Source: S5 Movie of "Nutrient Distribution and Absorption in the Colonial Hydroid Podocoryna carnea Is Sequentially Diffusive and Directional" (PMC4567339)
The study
The authors feed one polyp of an undisturbed colony an artificial pellet of egg white and brine shrimp homogenate containing Texas Red conjugated albumin. They then image where the fluorescent label goes in the colony, which consists of polyps joined by a network of tubular stolons with a shared fluid-filled lumen.

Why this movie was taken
It is a close view of part of one mid-stage colony (before medusae) followed for more than six days after a single feeding. No drug or genetic treatment is described for it. Greyscale brightness reports the labelled albumin or its label; thin lines are stolons. An opening schematic marks the fed polyp with a red circle; it is not marked in the fluorescence frames supplied. Frames are 3 h apart, from 87 to 129 h post-feeding (hpf, printed in yellow). Multi-day imaging used a flow-through chamber; colonies were usually viewed from below. The white scale bar's length is not stated for this movie.

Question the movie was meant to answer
Days after feeding, how is label distributed among and along the stolons in this region, and what do the stolons do over this period?

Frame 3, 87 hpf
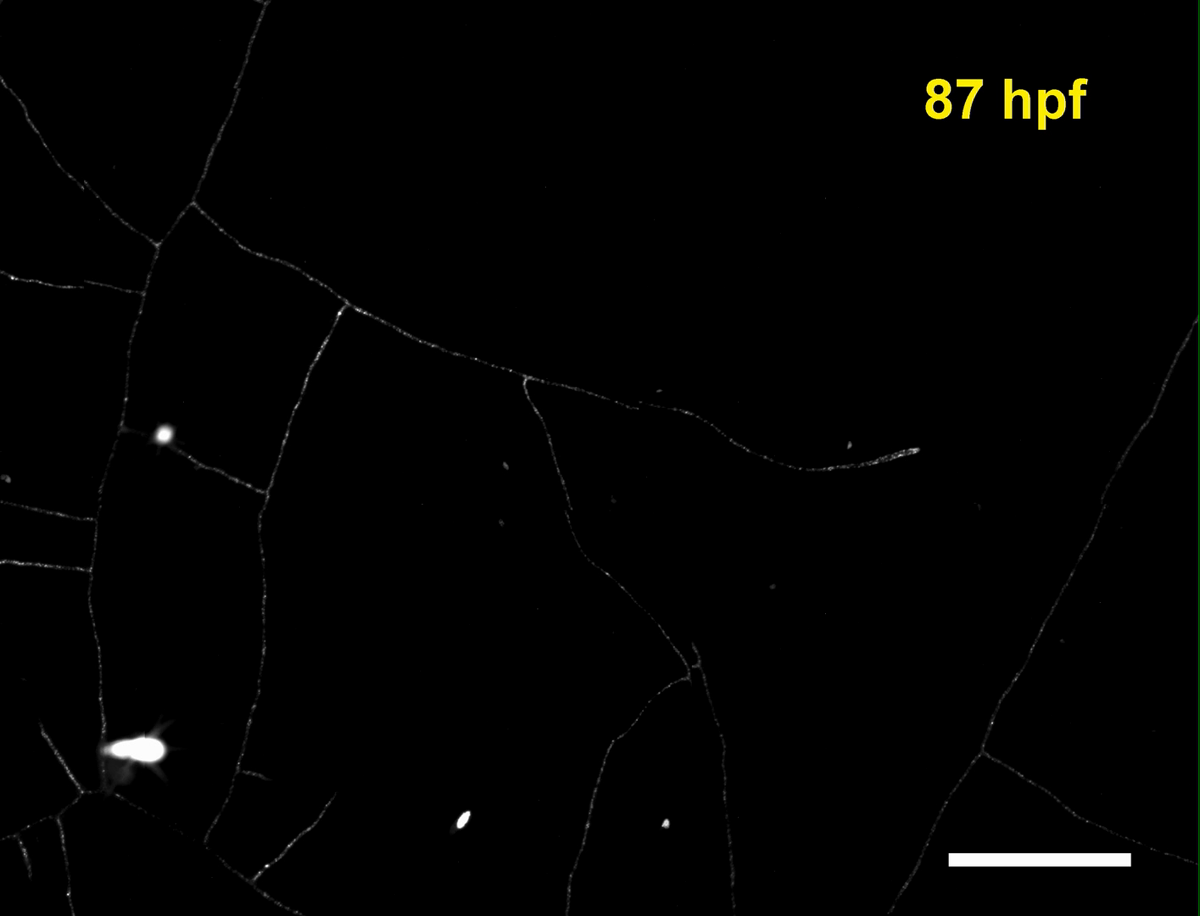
A *Podocoryna* colony is one animal with many mouths: polyps capture and begin digesting food, then their muscular contractions pump the gastrovascular fluid through stolons that share a single lumen. In hydroids generally, the gastrodermal cells lining that lumen take up food particles and protein and finish digestion inside the cell, while stolons elongate at their tips, branch laterally and fuse with neighbours. Labelled albumin given to one polyp therefore lets us ask where a meal ends up, and whether growing regions receive a share.

By 87 hpf the label has already spread through the whole visible network. The stolons carry it as fine, closely spaced puncta along their length rather than as a smooth fill, which suggests retention in lining cells, probably in endocytic vesicles, although particles in the lumen can't be excluded from one frame. The very bright polyp with tentacles sits where the opening schematic marks the fed polyp, so far more label remains at the feeding site than in any stolon; its body saturates the display, so its loss or gain of label can't be read. The compact bright body on a cross-connecting stolon is marked as another polyp, here seen nearly end-on: it was not fed, so its label must have come through the shared network. The stolons form closed meshes, implying earlier fusions, but several end freely. The longest free stolon is brightest in its broad terminal stretch, where label lies along both margins, making it a good candidate for growth.

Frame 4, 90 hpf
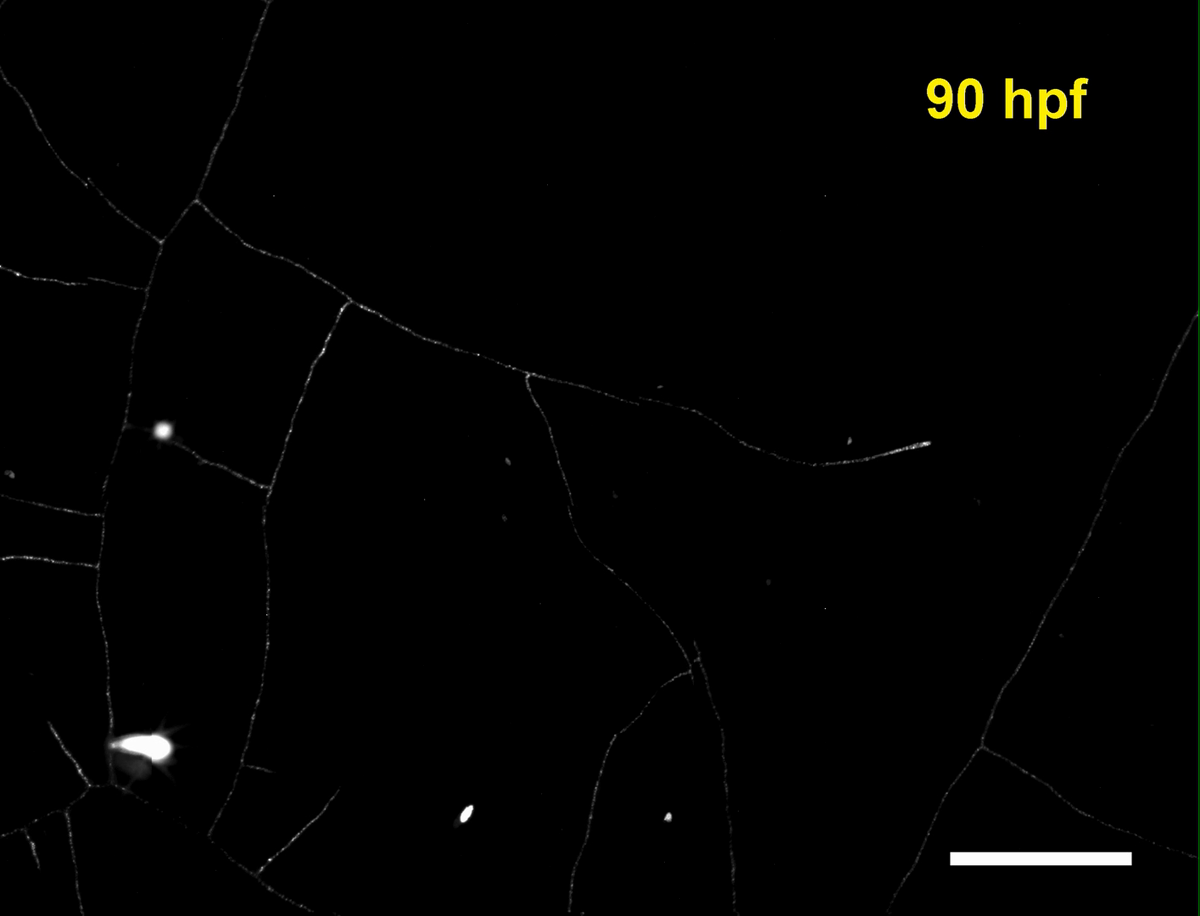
The longest free stolon is growing, which strengthens its candidacy as an active tip: measured against nearby fixed specks and the junctions behind it, its end has advanced by about 0.06 of the scale bar in 3 h. The other free ends have not measurably moved, so extension is local rather than colony-wide. The tip has also changed shape, from a broad stretch with label along both margins to a narrower, more compact one. Its peak brightness rises, but the total label near the end is nearly unchanged, so labelled cells packing closer together explain the brightening better than a burst of new uptake. Labelled gastrodermal cells may be moving forward with the tip, or tip cells may still take up a little label from the lumen. In *P. carnea*, elongation requires cells to move along the mesoglea (PMC4659590).

The mature stolons keep their punctate label with little change, as expected if lining cells hold it. The bright polyp has changed from two bulges to a pear shape with a narrow base, probably a change in contraction or posture, though a mosaic seam crosses its body.

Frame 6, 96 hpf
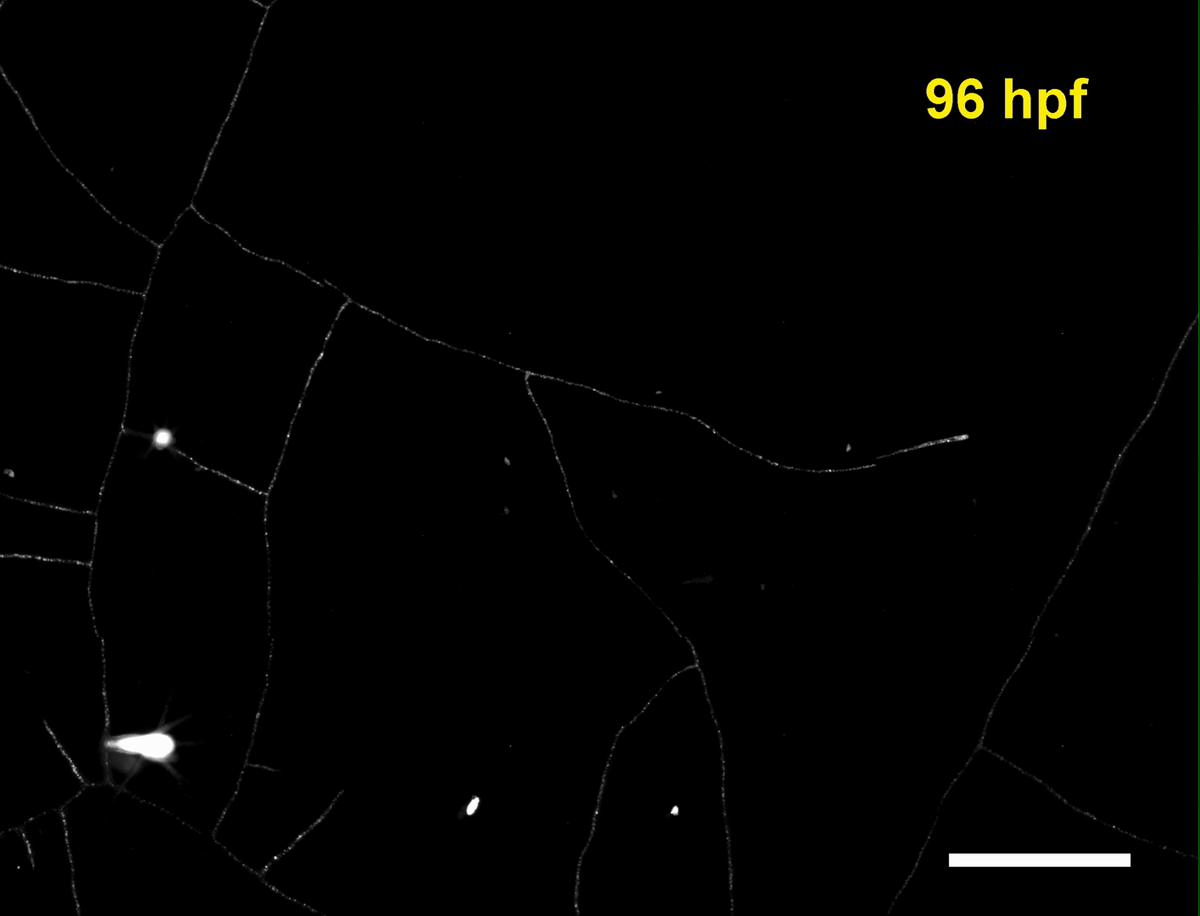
The leading stolon is still extending and has sped up: its tip has advanced by about one-fifth of the scale bar over 6 h, fairly evenly, roughly twice the pace of the preceding 3 h. The brightest label has moved forward with the tip, while the stretch the tip occupied at 90 hpf is now dimmer. That favours labelled cells travelling in or with the tip over a fixed deposit, although continuing uptake from the lumen could also keep a moving tip bright. The other free ends still show no clear growth, so extension remains local.

The end-on polyp on the cross-connecting stolon now shows its fine radiating tentacles more clearly than at 90 hpf, so it is probably spreading them, though focus may help. The very bright polyp shortened and then stretched out again with its tentacles spread, which suggests that it is active and probably still able to pump fluid. The branch point that now looks joined was split by a mosaic seam, so it isn't a new fusion.

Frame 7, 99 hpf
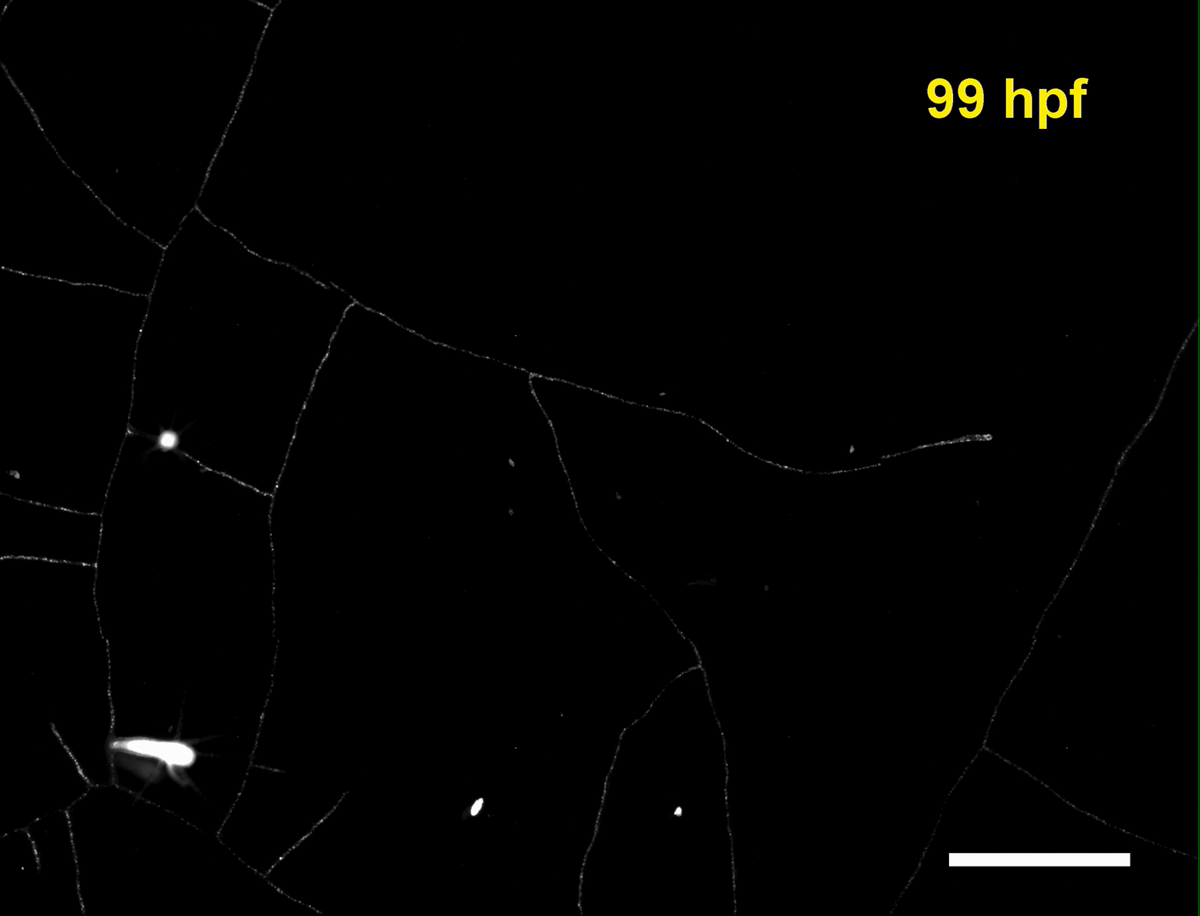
The leading stolon is still growing, at about the same pace as over the previous 6 h. Measured against a fixed speck beside it, its tip has advanced by roughly one-tenth of the scale bar in 3 h. This steadiness suggests sustained extension rather than a brief burst. Label again reaches the new end, but the end has rounded and opened out: label now lies along its two margins and around its front, leaving a dimmer centre, so peak brightness is lower than at 96 hpf. Labelled lining cells around an opened lumen, or spread around a rounded cap, would give this pattern. *P. carnea* tips are known to pulsate (PMC4659590), but frames 3 h apart can't follow a pulse. The other free ends have not measurably grown, and the mature stolons keep their puncta.

The very bright polyp has lengthened by about a fifth and become slimmer, as expected when its muscles change the shape of a fluid-filled body. A curved projection now stands out near its head end, probably a bent tentacle. The end-on polyp is essentially unchanged. Pumping can't be resolved at 3 h intervals.

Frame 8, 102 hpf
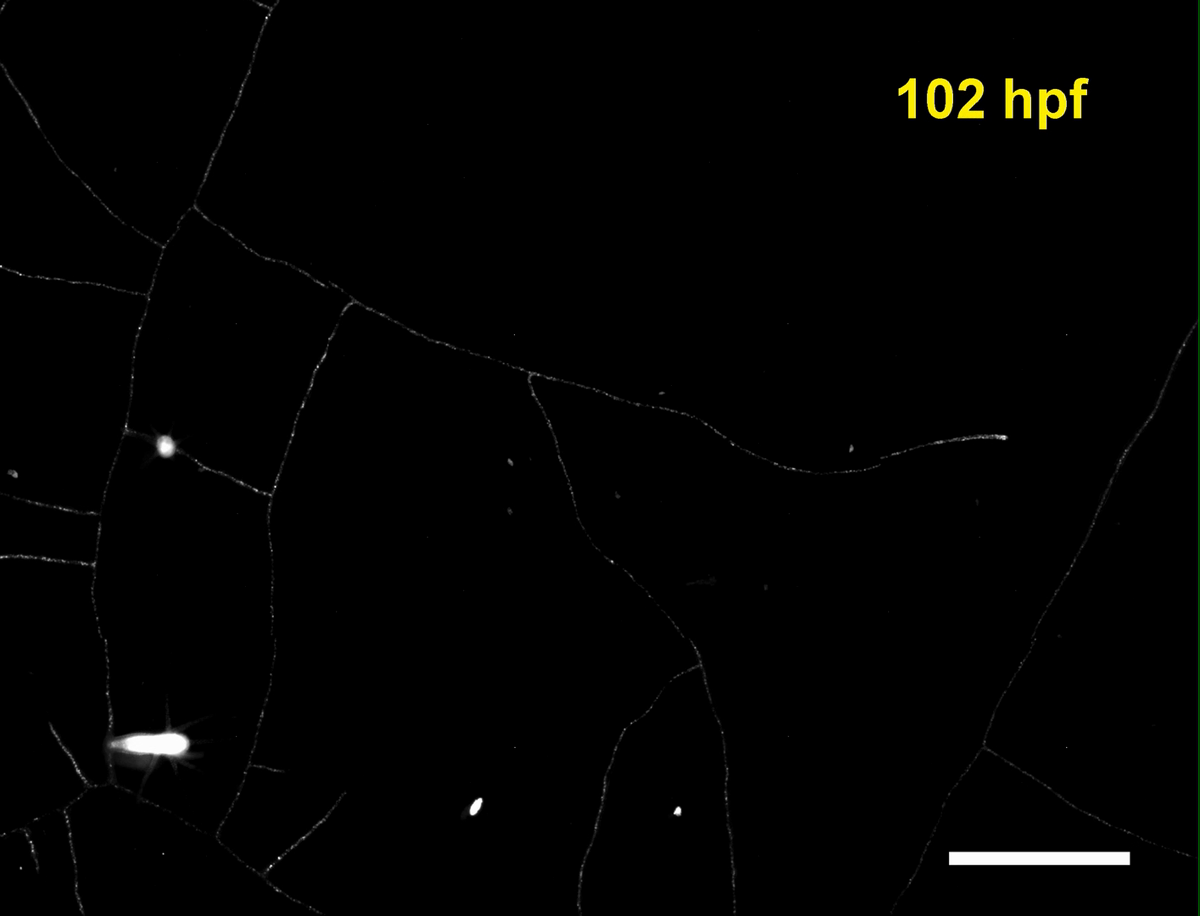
The leading stolon keeps growing at nearly its previous pace: its tip has advanced by a little under one-tenth of the scale bar in 3 h, so extension has now been fairly steady for about 12 h. The open, rounded end seen at 99 hpf has closed to a narrower one with label again strong at the extreme tip, and the stretch behind it looks more continuous. The opening was therefore temporary, a change in tip shape rather than a loss of labelled cells: the total label in the terminal third of a scale bar is nearly the same as at 99 hpf. Labelled cells moving forward and uptake at the tip both remain possible. The other free ends have not measurably grown, and the mature stolons keep their puncta.

The very bright polyp has straightened and become slightly shorter, with its tentacles spread, as a change in muscle contraction around a fluid-filled body would produce. The curved projection is gone, which fits a bent tentacle that has since moved. The end-on polyp has shifted slightly and looks more elongated, probably because it is leaning.

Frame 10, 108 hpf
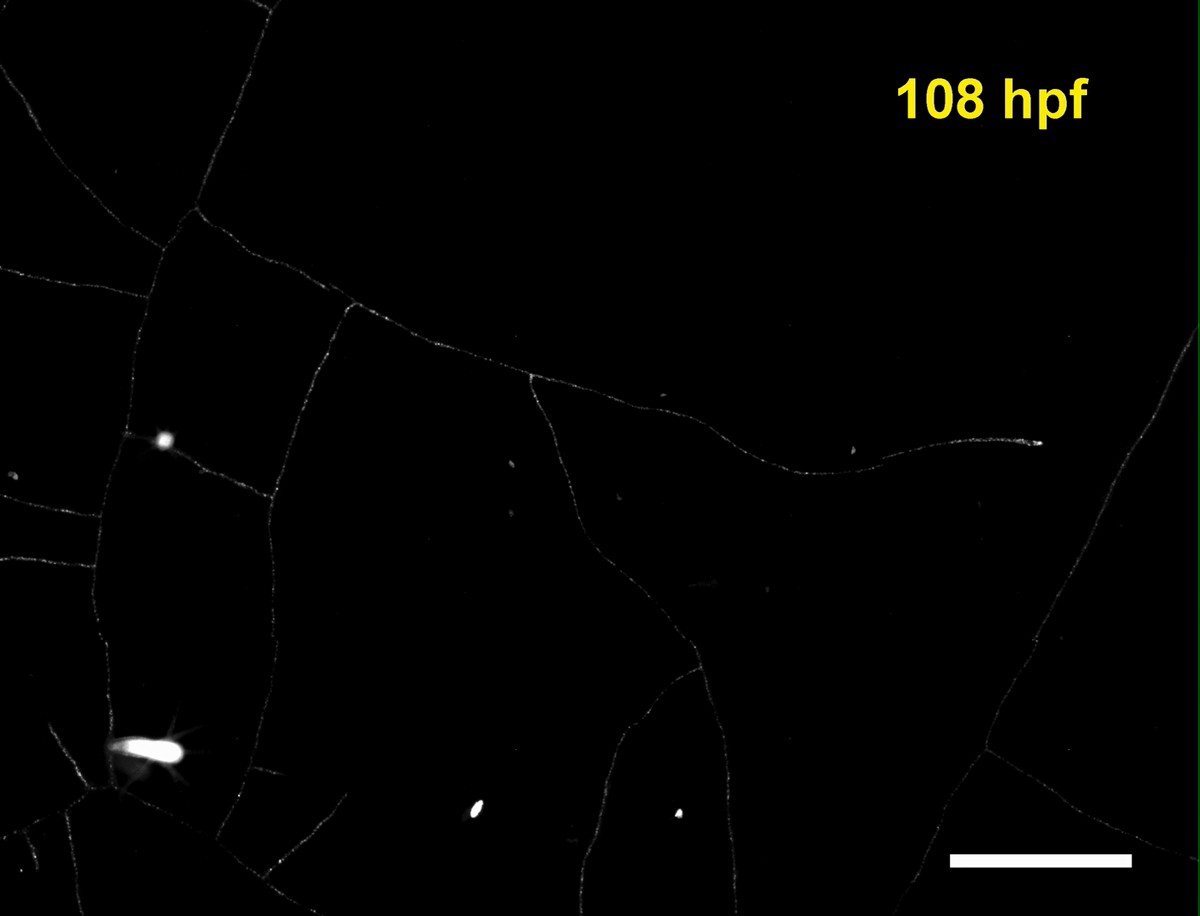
The leading stolon is still extending without slowing. Its tip has advanced by about one-fifth of the scale bar in 6 h, split fairly evenly between the two halves, so growth has now held steady for about 18 h, more than four days after the meal. Label is still strongest at the advancing end, while the stretch behind looks more beaded. This again fits labelled cells moving with the tip and leaving some label-bearing cells behind as tube lining, though uptake at the tip remains possible. The tip is heading toward a neighbouring stolon, now about half a scale bar away; hydroid stolons often fuse on contact, but nothing here shows that yet.

The other free ends have not measurably grown, and the mature stolons keep their puncta. The very bright polyp lengthened, then shortened, broadened at its base and tilted, so its muscles are still active. The end-on polyp is rounder again, which supports the idea that it had been leaning.

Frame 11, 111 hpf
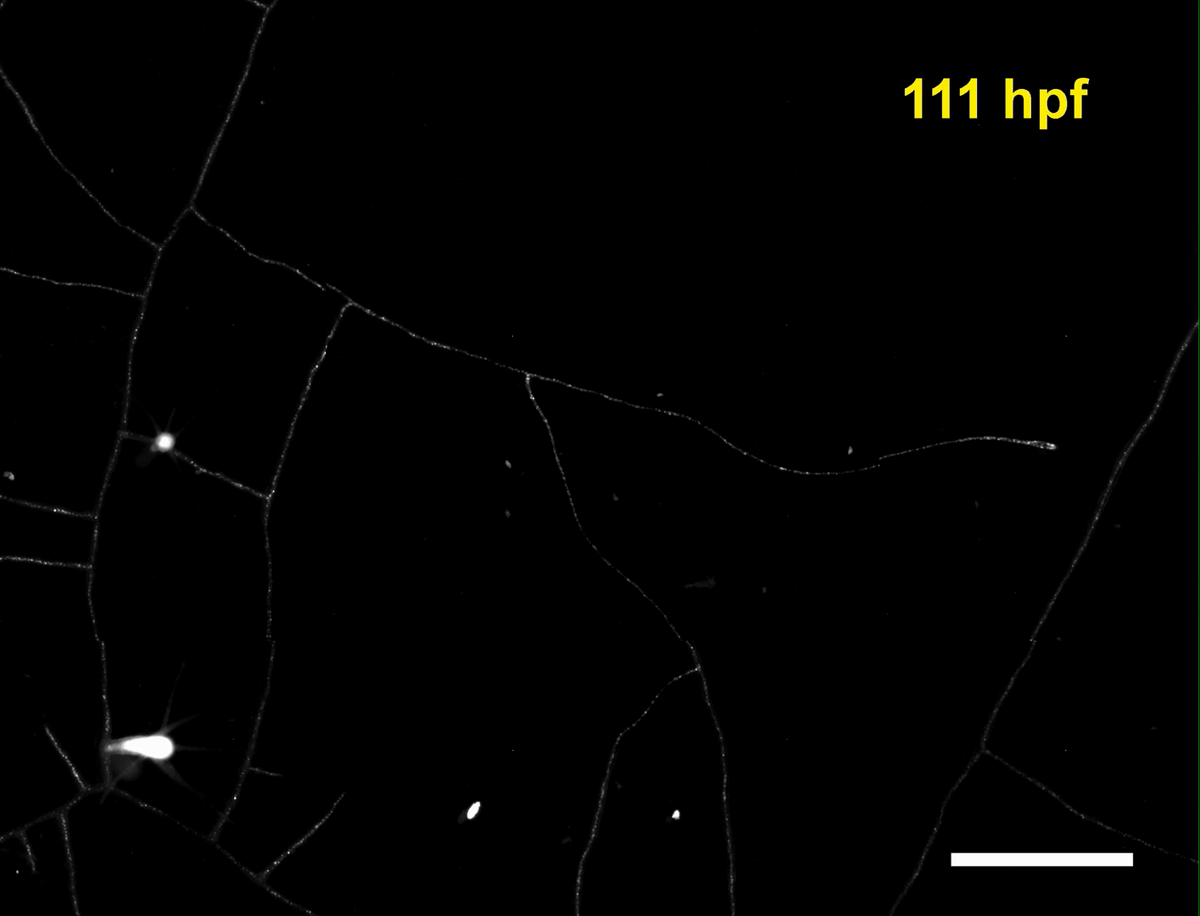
The leading stolon is still extending at its steady pace, now for about 21 h. Its tip has advanced by a little under one-tenth of the scale bar in 3 h, narrowing the gap to the neighbouring stolon to roughly 0.4 of a bar, with no contact or answering outgrowth. The terminal stretch has widened again, by about a quarter, with label partly along its two margins, much as the end looked at 99 hpf. This suggests labelled cells around a lumen at an expanded tip. A repeat fits the pulsations known for *P. carnea* stolon tips (PMC4659590), but 3 h sampling can't show a cycle.

The mature stolons keep their puncta but also show a faint, broader haze. It appears all at once across the network, and unattached debris becomes somewhat brighter too, so a focus or exposure change explains at least part of it and fluid filling need not be invoked. The very bright polyp has shortened by about a tenth and narrowed at its base, with tentacles outstretched, so it remains active. The other free ends have not measurably grown.

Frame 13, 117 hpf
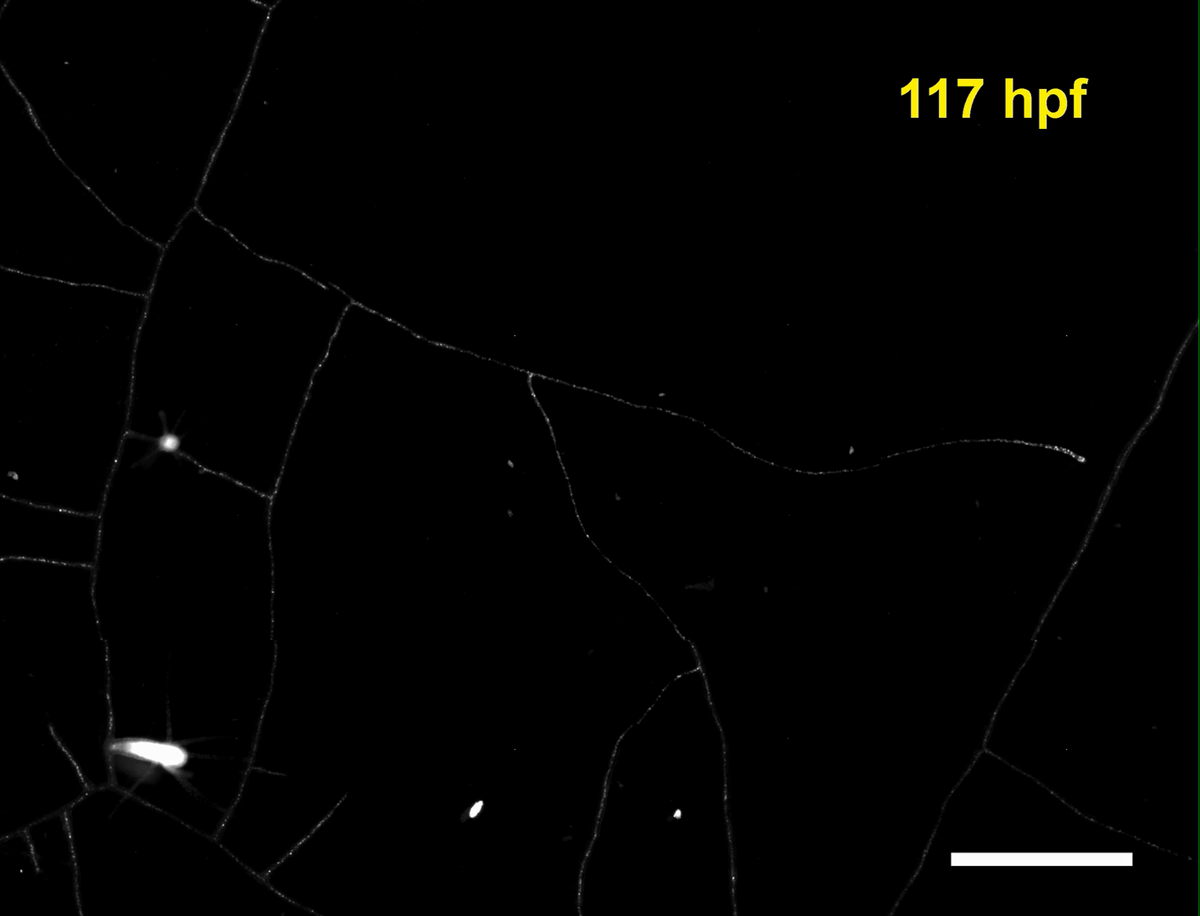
The leading stolon is still extending and has now turned toward its neighbour. Its tip has advanced by a little under one-fifth of the scale bar in 6 h, close to its earlier pace, so growth has lasted about 27 h. The newest stretch bends, so the tip approaches the other stolon more squarely, and the gap has halved to about 0.2 of a bar. In *P. carnea*, stolons fuse when a tip approaches the flank of another stolon of the same colony (PMC4892489), so the turn may be guided, but this tube has curved before with no close neighbour ahead. There is no contact and no answering outgrowth.

Label still marks the extreme tip, but the end looks narrower and more beaded than at 111 hpf. That widening was therefore temporary as well, which fits rhythmic tip shape changes without proving a cycle.

The very bright polyp has relaxed to about 15% longer, tilting and repositioning its tentacles. The other free ends have not measurably grown, and the mature stolons keep their puncta.

